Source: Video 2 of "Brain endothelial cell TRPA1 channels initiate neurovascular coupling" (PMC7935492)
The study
The authors ask whether TRPA1 ion channels in the endothelial cells of mouse brain capillaries take part in controlling local blood flow. They use isolated cells, isolated vessels and living mice.

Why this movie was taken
It is an example of the isolated-vessel assay. A parenchymal arteriole with its attached capillaries is dissected from mouse brain, mounted on glass micropipettes, held at 40 mmHg and bathed in warm (37 °C) artificial cerebrospinal fluid; the outermost capillary tips are pinned down. In this preparation the capillaries lie at the far end of a side branch of the arteriole. AITC (30 µM), a TRPA1 activator, is puffed locally from a micropipette onto the capillary ends after 10 s (the text describes 7 s pulses). The mouse is probably wild-type; the caption does not say. Single panel, transmitted light, greyscale, no fluorescent marker; structures are not labelled in the frames. The printed clock runs from 00:00 to 01:00, read as min:s. Scale bar 50 µm.

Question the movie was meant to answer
Does any part of the vessel preparation change after the local AITC application, and if so where, when and how?

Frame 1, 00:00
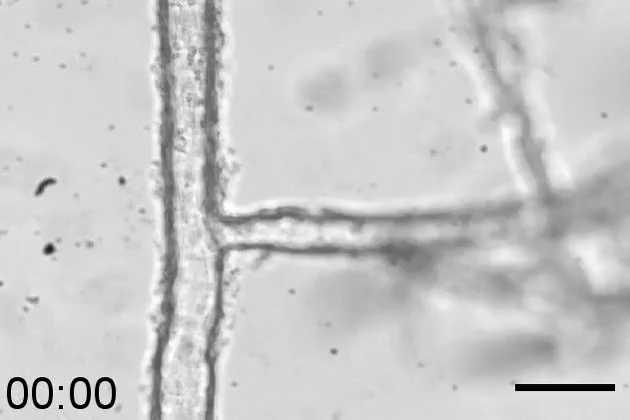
This is a small piece of brain microcirculation: a parenchymal arteriole gives off a side branch, which leads to capillaries at its far end, where the tissue is tangled and out of focus. In the arteriole, endothelium lines the lumen and smooth muscle wraps around it, and here the two appear together as the dark wall bands. Capillaries lack this muscle coat; they have endothelium with scattered pericytes. At 40 mmHg, arterioles like this normally develop myogenic tone: pressure depolarises the smooth muscle, Ca2+ enters and the muscle holds a partial contraction, leaving room to constrict or dilate.

The experiment asks whether capillary endothelium can command that muscle from a distance. AITC opens TRPA1, a Ca2+-permeable cation channel, by modifying its cysteines. Because the puff is aimed at the capillary ends, a change in the upstream arteriole would suggest a signal conducted along the vessel wall, provided the drug itself does not spread there.

No drug has been given yet, so this is the baseline. The arteriole's lumen is about 16 µm on one side of the branch point and about 20 µm on the other; the branch's is about 10-11 µm. The narrower arteriolar segment may hold more tone, or may simply be built smaller. One frame cannot tell; later diameter changes will be more informative.

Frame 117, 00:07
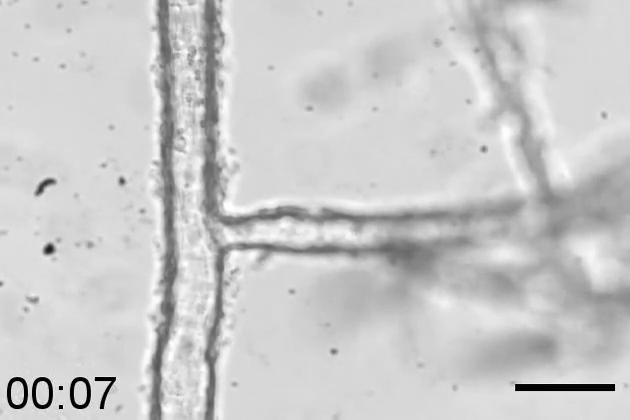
The vessel is at rest: over these 7 s, all before the AITC puff, neither the arteriole nor its side branch visibly changes diameter. Wall tension therefore balances the 40 mmHg inside. That tension probably comes partly from steadily contracted smooth muscle, but a fully relaxed vessel held by its elastic wall would look equally still, so tone remains unproven. The capillary end and the junction also keep their shape, so the pinned tissue is not pulling on the branch.

Many pressurised arterioles show vasomotion, rhythmic contractions driven by synchronised Ca2+ oscillations in the muscle. None appears here, although a cycle of about 10 s or longer would not be fully sampled in this window. The quiet baseline still helps: a clear, sustained change in calibre after the puff would be hard to put down to spontaneous activity of the kind seen so far.

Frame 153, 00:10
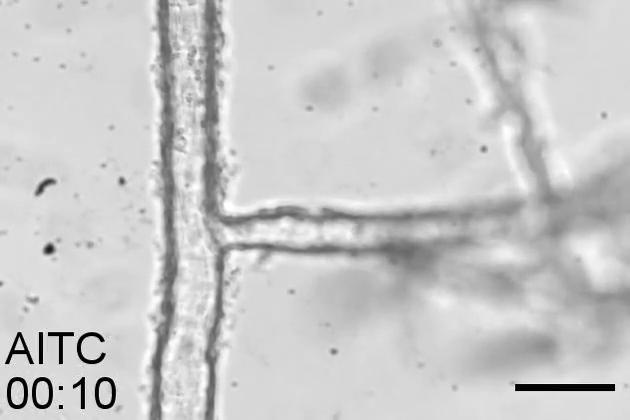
The preparation reaches the start of the AITC puff still at rest: the arteriole and side branch keep the same calibre up to the moment the label appears. The baseline therefore extends to the full 10 s, with no slow drift or vasomotion visible. The capillary end has not been visibly jolted either, although the drug pulse has only just begun and cannot itself be seen.

No response is expected yet. AITC must first reach the capillary endothelium, enter the cells and modify TRPA1 before Ca2+ flows in. Any signal must then travel roughly 150 µm or more along the branch to the arteriole, where the muscle needs time to change its force. The delay will be informative: in other vessels, hyperpolarisation passes through gap junctions almost instantly over such distances, whereas Ca2+ waves relayed from cell to cell take seconds or longer. Drug spreading through the bath could also cause a delay.

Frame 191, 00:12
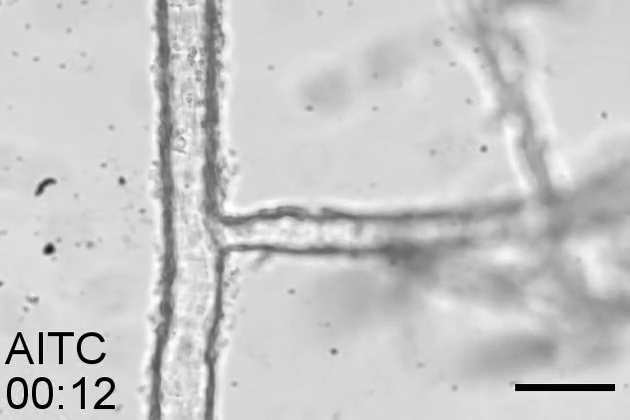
The vessel wall has begun to relax about 2 s into the AITC puff. The narrower arteriolar segment opens from about 16 to 17 µm and the side branch from about 10.5 to 11.4 µm, while the wider arteriolar segment gains only about 0.4 µm. The change emerges from the baseline between about 1 and 2 s after the puff starts, in branch and arteriole almost together, so I cannot say which leads. A blurred capillary by the branch's far end shifts sideways by about 1 µm, so the ejected fluid probably nudges that tissue.

The response is fast for a drug that must enter the endothelium and modify TRPA1. A small molecule would need roughly 10 s to diffuse the 150 µm along the branch, so plain diffusion is too slow to reach the arteriole, although fluid pushed out by the puff could carry it faster. A conducted signal, probably hyperpolarisation that closes the muscle's voltage-gated Ca2+ channels, fits better. Neither Ca2+ nor voltage shows in transmitted light.

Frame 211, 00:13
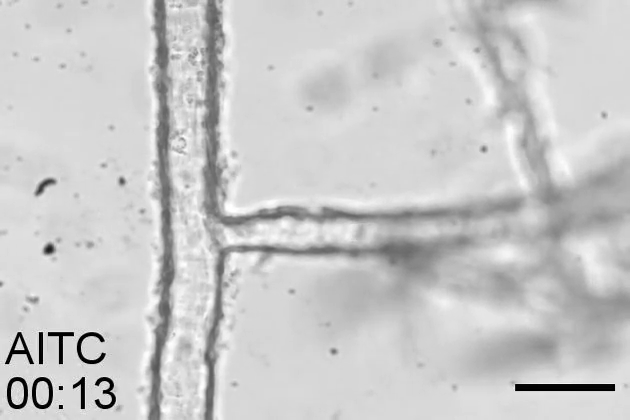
The arteriole's smooth muscle is clearly relaxing, a little under 4 s into the AITC puff. The narrower segment opens from about 17.2 to 18.8 µm within this second or so, at up to 1.7 µm per second. Its two walls move in opposite directions, the wall facing away from the branch travelling farther, so the vessel is widening and not just drifting. The branch joins in, reaching about 12 µm, and the wider segment gains about 0.6 µm.

The muscle must therefore have been holding tone at rest, the point left open at baseline: as its Ca2+ falls and cross-bridges detach, the 40 mmHg inside pushes the wall outward. The branch and both sides of the junction take part together. That fits a signal spreading through electrically coupled endothelium to the muscle and the branch's mural cells, which in this transitional zone are often contractile. AITC carried along with the ejected fluid is not excluded by this view alone.

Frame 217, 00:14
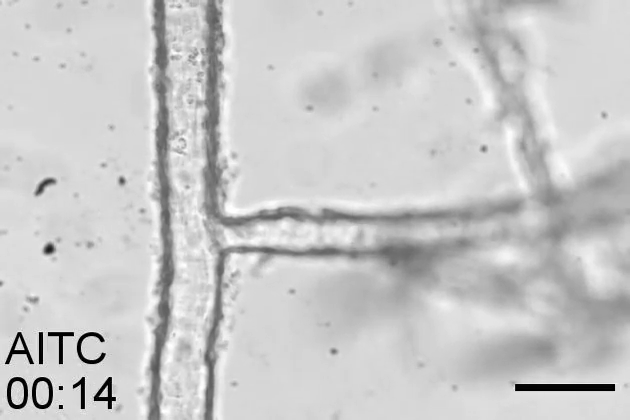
The arteriole keeps relaxing about 4 s into the AITC puff. In less than half a second the narrower segment gains another 0.5-0.6 µm, to about 19.5 µm, or roughly 20% above rest. The wall facing away from the branch does most of the moving, and the branch-side wall, held by the attached branch, yields less. The branch itself creeps wider, to about 12.2 µm.

Steady, progressive widening is what falling muscle Ca2+ should produce, because each loss of cross-bridges lets the pressure stretch the wall a little further. A puff merely pulling on the tissue would displace both walls the same way, which is not the pattern in this segment. The drug is still being delivered, so the relaxing signal, whatever carries it, is probably still being renewed at the capillary end.

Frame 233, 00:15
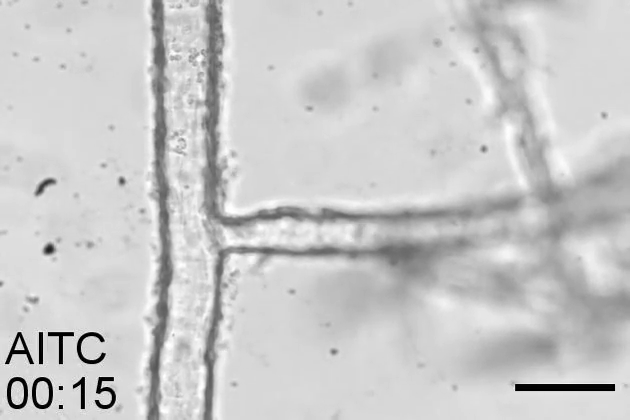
The arteriole's smooth muscle goes on relaxing, about 5 s into the AITC puff. The narrower segment opens by a further 1.3 µm over this second, to nearly 21 µm, about 30% above rest. Both of its walls move outward, the one facing away from the branch much more. On the other side of the junction the whole vessel also shifts away from the branch, so only about 0.2 µm of that movement is true widening.

The side branch widens too, to about 12.5 µm, some 20% above rest. It therefore has tone to lose, and its mural cells relax along with the arteriole. The narrower arteriolar segment yields most and the wider one least. If the wider segment rested with less tone, the same signal would have less contraction to remove there; weaker coupling to the endothelium would look similar.

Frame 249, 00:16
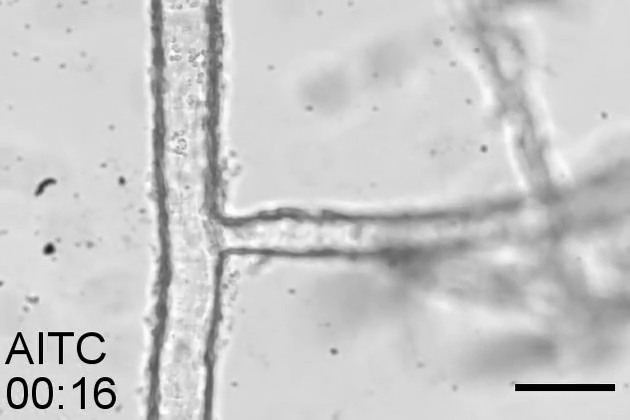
The arteriole relaxes further about 6 s into the AITC puff, but more slowly: the narrower segment gains about 0.8-1 µm, reaching 21-22 µm, roughly a third wider than at rest. The side branch opens to about 12.8 µm. The branch is also carried sideways by about 1 µm compared with its resting position, in step with a slide of the arteriole along its own axis. That is what a tethered branch would do as the vessel it hangs from swells and stretches.

The slowing suggests that the muscle is running out of contraction to release, or that the stiffer parts of the wall are beginning to take the load. Elastic fibres and collagen bear more of the 40 mmHg as the muscle lets go. The relaxing signal is still strong, because nothing has turned back while the pulse lasts.

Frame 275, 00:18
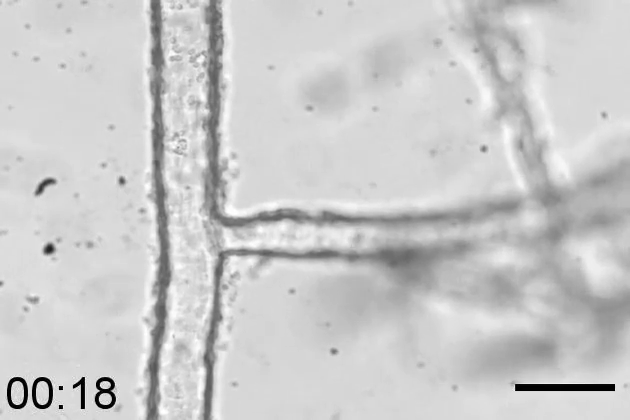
The arteriole is still widening as the AITC pulse ends, about 7-8 s after it began. The narrower segment reaches about 22.6 µm, some 40% above rest, but it now gains only about 0.6 µm per second. The side branch levels off near 12.9 µm and the wider arteriolar segment near 22.3 µm. The two arteriolar segments, unequal at rest, have become nearly the same width. Both may therefore be nearing the width that their passive walls allow, the narrower one having started with more tone.

The end of the puff need not end the stimulus. AITC modifies TRPA1 cysteines covalently, so channels can stay active after the pulse, and leftover drug takes time to wash away. Related work with brain capillaries describes capillary Ca2+ signals that are converted to hyperpolarisation near the arteriole by SK and IK channels and then conducted to the muscle (PMC8151290). A dilation that began within 2 s fits a fast final step of that kind, although neither step is visible here.

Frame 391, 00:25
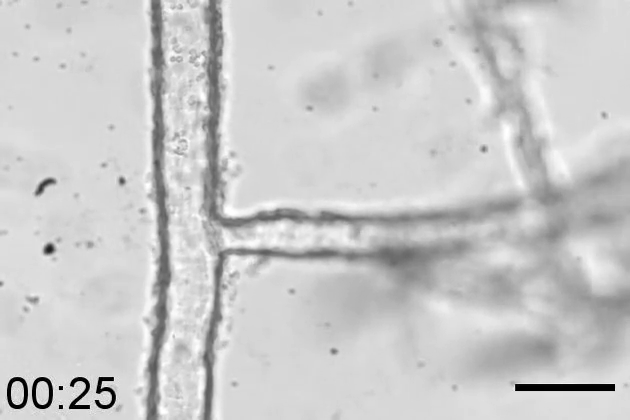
The arteriole passes through its fullest dilation and starts to recover between about 8 and 15 s after the AITC puff began. The narrower segment peaks near 23 µm at about 11-12 s after puff onset, some 45% wider than at rest, and then eases to about 22.4 µm. The wider segment peaks near 22.5 µm, only about 10% up, and the branch near 13.2 µm, about 25% up. The wall bands of the narrower segment look slightly thinner at the peak, as expected of a wall being stretched and not of a simple focus shift.

The peak comes several seconds after the pulse ends, so the relaxing signal outlasts drug delivery, or the muscle takes that long to clear Ca2+ and detach its cross-bridges. The turn to narrowing means that the muscle is regaining Ca2+ and force. TRPA1 inactivates when intracellular Ca2+ is high (PMC5362816), which could shut the stimulus off even with cysteines still modified, and drug washout could contribute.

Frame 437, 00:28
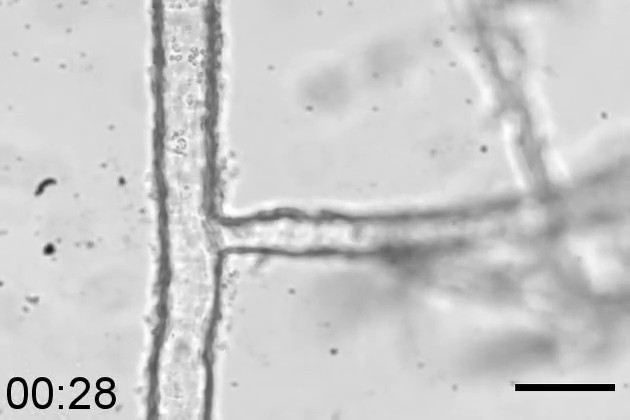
The arteriole's smooth muscle is contracting again, 15-18 s after the AITC puff began. The narrower segment falls from about 22.4 to 20.8 µm, with both walls moving inward, and the side branch narrows from about 12.7 to 12.1 µm. The wider segment, which had opened least, closes only slightly. The vessel is still about 30% wider than at rest, so this is recovery from a dilation, not a constriction below baseline.

Returning tone at unchanged bath conditions suggests that the hyperpolarising influence is fading: voltage-gated Ca2+ channels reopen, Ca2+ re-enters the muscle and the stretched wall is pulled back. Stretch itself may help by provoking a myogenic contraction. The cells in the arteriole lumen stay almost in place, so there is little net flow, and flow-induced endothelial signalling is an unlikely cause of either the widening or its reversal.

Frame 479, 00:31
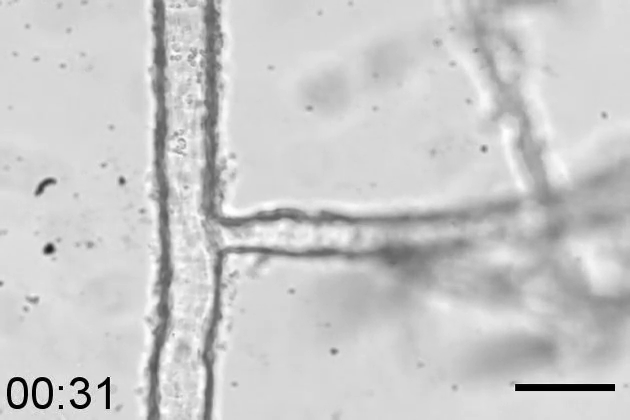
The arteriole continues to regain tone, 18-21 s after the AITC puff began. The narrower segment closes from about 20.8 to 19.6 µm, roughly half of the way back from its widest to its resting calibre. The branch follows, from about 12.1 to 11.8 µm, and the wider segment falls from about 21.8 to 21.4 µm. All three recover over the same seconds, as they had dilated together, which argues for one shared signal waning and against separate local events.

The muscle is therefore still responsive: the dilation is reversible and not caused by injury or a burst of excess pressure. The wall returns more slowly than it opened, at about 0.4 µm per second against up to 1.7 µm per second. The relaxing signal probably decays gradually, as capillary Ca2+ is cleared or TRPA1 becomes inactive.

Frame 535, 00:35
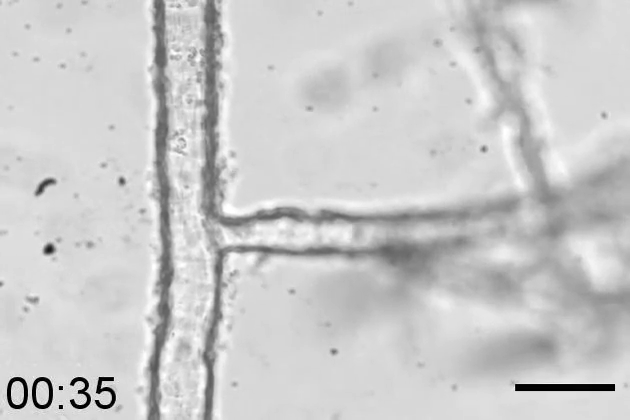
The arteriole's recovery slows 21-25 s after the AITC puff began. The narrower segment narrows by a further 0.6-0.8 µm, to about 19 µm, still nearly 20% above its resting width. The wider segment holds near 21.4 µm. The side branch narrows by perhaps 0.1-0.3 µm, to about 11.5 µm; the inward creep of its wall facing the capillary tangle belongs to this shared recovery and does not need a separate constrictor action of AITC.

The slowing suggests that much of the relaxing drive has gone but not all of it. A residual signal could come from TRPA1 channels still modified by AITC, from lingering endothelial Ca2+, or from muscle that takes time to refill its contractile reserve. Stretched elastic walls can also creep, so a small part of the remaining width may be passive.

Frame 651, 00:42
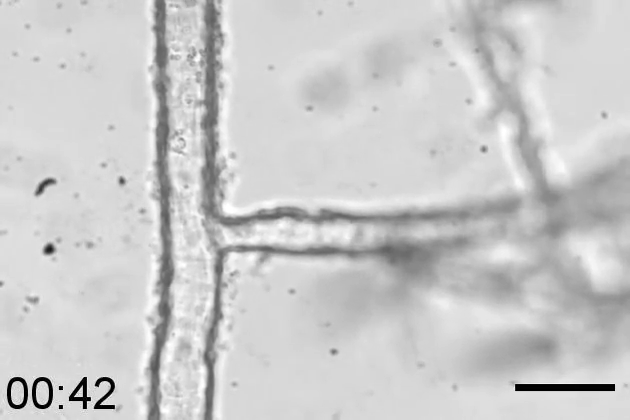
The arteriole settles into a plateau 25-32 s after the AITC puff began, with its tone only partly regained. The narrower segment loses another 0.5 µm or less and stays near 18.5 µm, about 15% wider than at rest. The wider segment and the branch hold at about 21.4 and 11.5 µm, also slightly above their baselines. The capillary-end vessels do not visibly pull on the branch, and one blurred vessel there that had looked wider during the dilation is back to its original form, although a focus change could explain that.

A plateau above baseline means that a weak relaxing influence persists or that the muscle has reset to a slightly lower tone. AITC's covalent action on TRPA1 makes a lingering signal plausible. A slow creep of the stretched wall would look the same, because the movie shows only calibre.

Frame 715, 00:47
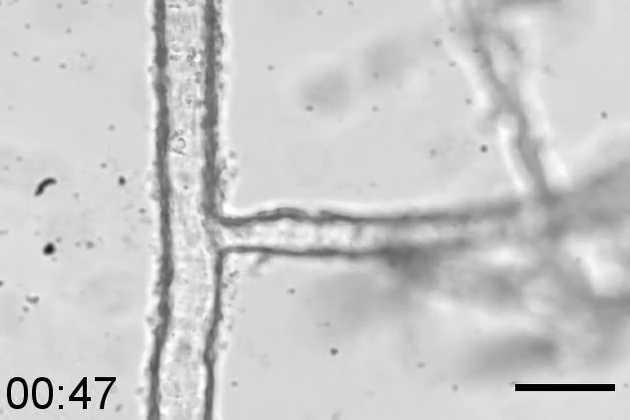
The arteriole holds its partly recovered calibre 32-37 s after the AITC puff began. The narrower segment stays at about 18.5 µm, roughly 15% above rest, with at most 0.4 µm more narrowing close to the junction. The wider segment and the branch also stay slightly open. Muscle force and luminal pressure are balanced again, at a lower tone than before the puff.

The timing also bears on drug spread. A small molecule like AITC would diffuse 150 µm in roughly 10-20 s, so any AITC drifting to the arteriole through still fluid would have arrived around the peak or during the recovery. No second widening follows, and the dilation had begun within about 2 s of the puff. Simple diffusion of drug to the arteriole is therefore a weak explanation for the main response, although bath flow could carry AITC faster, and a little direct action might contribute to the residual width.

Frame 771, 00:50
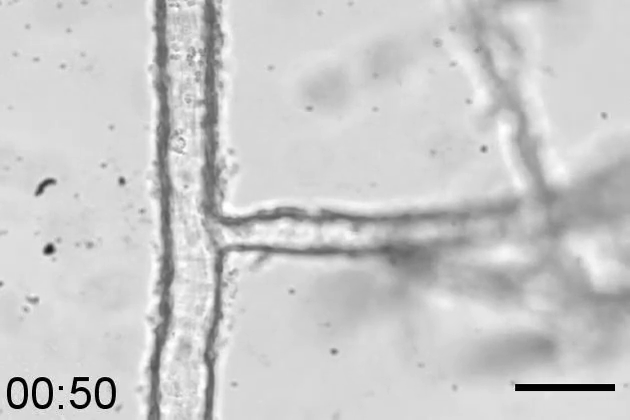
The arteriole regains a little more tone 37-40 s after the AITC puff began. The narrower segment eases from about 18.5 to 17.9 µm, which leaves it about 12% wider than at rest. The side branch narrows by some 0.4-0.5 µm, to about 11 µm, close to its baseline, while the wider arteriolar segment barely changes. Each step is small, but the arteriole and the branch move the same way, so a late phase of muscle contraction is more likely than measurement noise.

The relaxing signal has therefore largely faded by now. Its remnant could reflect TRPA1 channels that AITC still holds open or a wall that has crept slightly under the earlier stretch. The blurred capillary beside the branch's far end sits slightly displaced from where it began, but nothing at the capillary end narrows sharply, so there is no sign that pericyte contraction is pulling on the branch.

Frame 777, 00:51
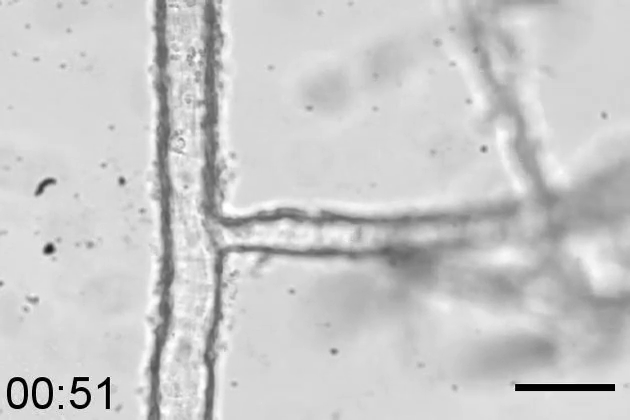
The arteriole's smooth muscle does not visibly change its force over this fraction of a second, 40-41 s after the AITC puff began. The walls keep their spacing on both sides of the junction, and the side branch holds its calibre. The narrower segment stays at about 18 µm and the branch near 11 µm, both slightly above where they rested before the puff.

So short a quiet interval says only that the late recovery is not abrupt. The vessel has returned most of the way from its dilation, and the small remaining width is held steadily, as expected if the muscle's tone has come to a new balance with the 40 mmHg inside. Whether the capillary endothelium still carries some raised Ca2+ cannot be seen here.

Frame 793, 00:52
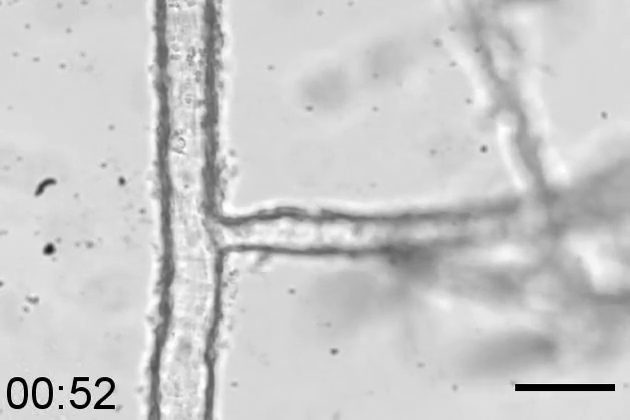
The arteriole's tone is steady 41-42 s after the AITC puff began. The narrower segment stays near 17.9 µm, about 12% above its resting width, the wider segment near 21.1 µm and the side branch near 11.2 µm. The blurred vessels at the capillary end hold their shape, with no sign of mural-cell contraction or traction.

The branch's behaviour over the response adds a clue, because it lies on the route from capillaries to arteriole. It widened and recovered along with the arteriole, so its mural cells also relaxed; a conducted signal passing through it would be expected to do this. AITC acting on the branch directly would look similar, and calibre alone cannot separate the two. Capillary endothelial Ca2+ remains invisible here.

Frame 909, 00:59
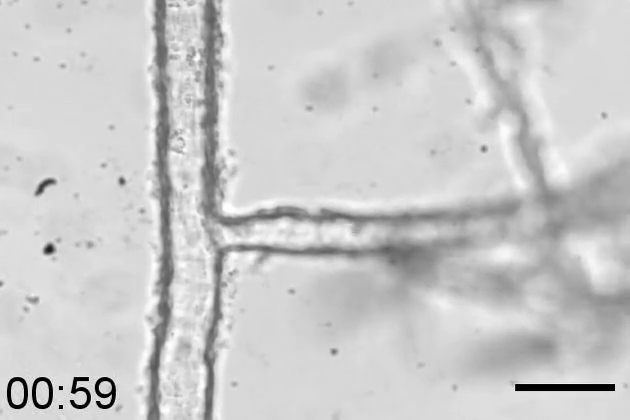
The arteriole's smooth muscle holds nearly the same force 42-49 s after the AITC puff began. The narrower segment stays at about 18 µm, roughly 13% above rest. If anything, arteriole and branch ease open by 0.2-0.4 µm, so tone is not climbing further; a change this small could be slow vasomotion or residual dilator drive. A blurred capillary beside the branch's far end swings sideways by about 1 µm, which suggests passive jostling rather than contraction.

The response has therefore not fully reversed within about 40 s of the end of the pulse. A persistent TRPA1 signal would fit AITC's covalent chemistry, but a small passive creep of the wall fits equally well. A second puff, or washing in a TRPA1 blocker at this point, would tell a lingering signal from a changed wall.

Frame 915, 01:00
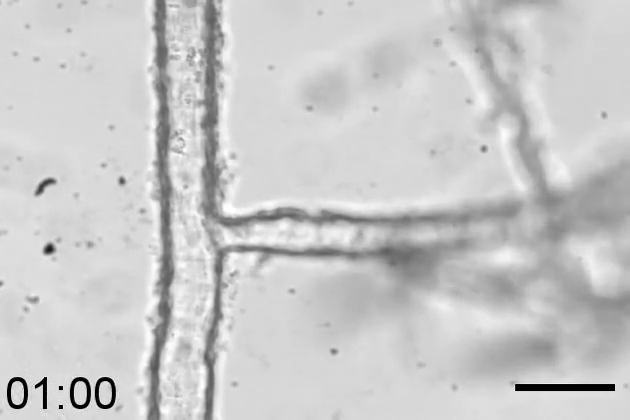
The arteriole ends the recording with tone largely but not completely restored, about 50 s after the AITC puff began. Over this brief step the walls hold their spacing: the narrower segment is about 18 µm wide against 16 µm at rest, the wider segment about 21.3 against 20.4 µm, and the branch about 11.5 against 10.5 µm. Roughly a quarter to two-fifths of the widening remains.

The preparation therefore gives a clear, transient dilation that starts during the puff and then mostly recovers. That sequence fits capillary endothelial TRPA1 sending a relaxing signal upstream to the muscle, but calibre alone does not identify the channel or the messenger. A vehicle puff, TRPA1 block, cutting the capillaries from the arteriole, and a maximal-relaxation test would tell conduction from drug spread and show how much tone the vessel held.

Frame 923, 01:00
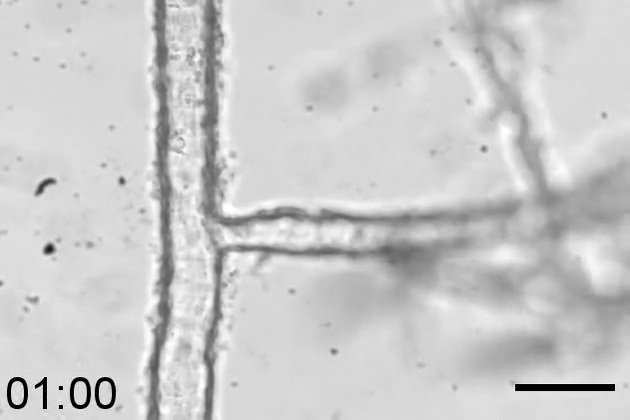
The arteriole's smooth muscle does not change its force in this last fraction of a second, still about 50 s after the AITC puff began. The arteriole and side branch keep their calibre, and the blurred capillary-end vessels hold their shape, with no sign of mural-cell contraction or traction.

So brief a window adds little about TRPA1: relaxation or constriction would normally take longer to show, and endothelial Ca2+ remains invisible. It does confirm that the vessel ends slightly wider than it began, by about 2 µm in the narrower arteriolar segment and 1 µm in the branch, with the muscle and elastic wall together balancing 40 mmHg. The dilation has mostly reversed, and whether the rest would recover lies beyond the recording.

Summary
The arteriole's muscle holds partial contraction against 40 mmHg, and capillary stimulation relaxes it. AITC opens TRPA1, admitting Ca2+; the endothelium then probably passes a relaxing signal along the branch, ending as muscle hyperpolarisation.

During the first 10 s, calibre was steady: the lumen was about 16 µm on one side of the junction, 20 µm on the other and 10.5 µm in the branch. Within 1-2 s of the puff all three began to widen. The narrower segment opened fastest near 00:13-00:14, peaked at about 23 µm near 00:21-00:22 (about 45% up), was half recovered by 00:31 and settled at about 18 µm. The branch widened too, by about 25%, and the wider segment by about 10%. The muscle therefore held tone, gave it up and regained most of it.

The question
Yes: arteriole and side branch dilate during the AITC puff and then mostly recover. Compare 00:10, 00:21 and 01:00.

Where and when are clear; how is not shown, because neither Ca2+ nor voltage is visible. Drug spread is unlikely: diffusion over about 150 µm would take about 10 s, and in the paper's dye-puff movie, on another vessel, the dye stays at the capillary end and the arteriole keeps its width. Another paper movie shows AITC raising endothelial Ca2+ from the capillaries toward the arteriole within about 2 s, and a TRPA1 blocker nearly abolishes this. Related work reports that endothelial TRPA1 loss, TRPA1 block or cutting the capillaries off diminishes the dilation (PMC8151290).

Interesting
1. The narrower arteriolar segment widens most, and at the peak both segments are nearly equal, about 22-23 µm. They may share a similar passive width but rest with different tone, perhaps about 30% against 10%; uneven coupling is the alternative. High confidence in the pattern, moderate in the cause. Test: trace diameters along the vessel, then relax it fully in Ca2+-free solution.

2. Widening peaks about 4-5 s after the pulse, and a quarter to two-fifths of it remains at the end, although most recovers despite AITC's covalent action. Ca2+-dependent TRPA1 inactivation (PMC5362816), drug washout or fading of the relayed signal could end it; lingering channel activity or wall creep could leave the remnant. High confidence in the time course, low in the cause. Test: image endothelial Ca2+ with diameter, and add a TRPA1 blocker during the plateau.

3. A blurred capillary by the branch's far end shifts about 1 µm as the puff starts, then looks wider (about 10 to 13 µm) and later returns. The shift is probably the jet; the widening could be pericyte relaxation, or lifting out of focus. Low confidence. Test: three-dimensional imaging with labelled pericytes and a vehicle puff.

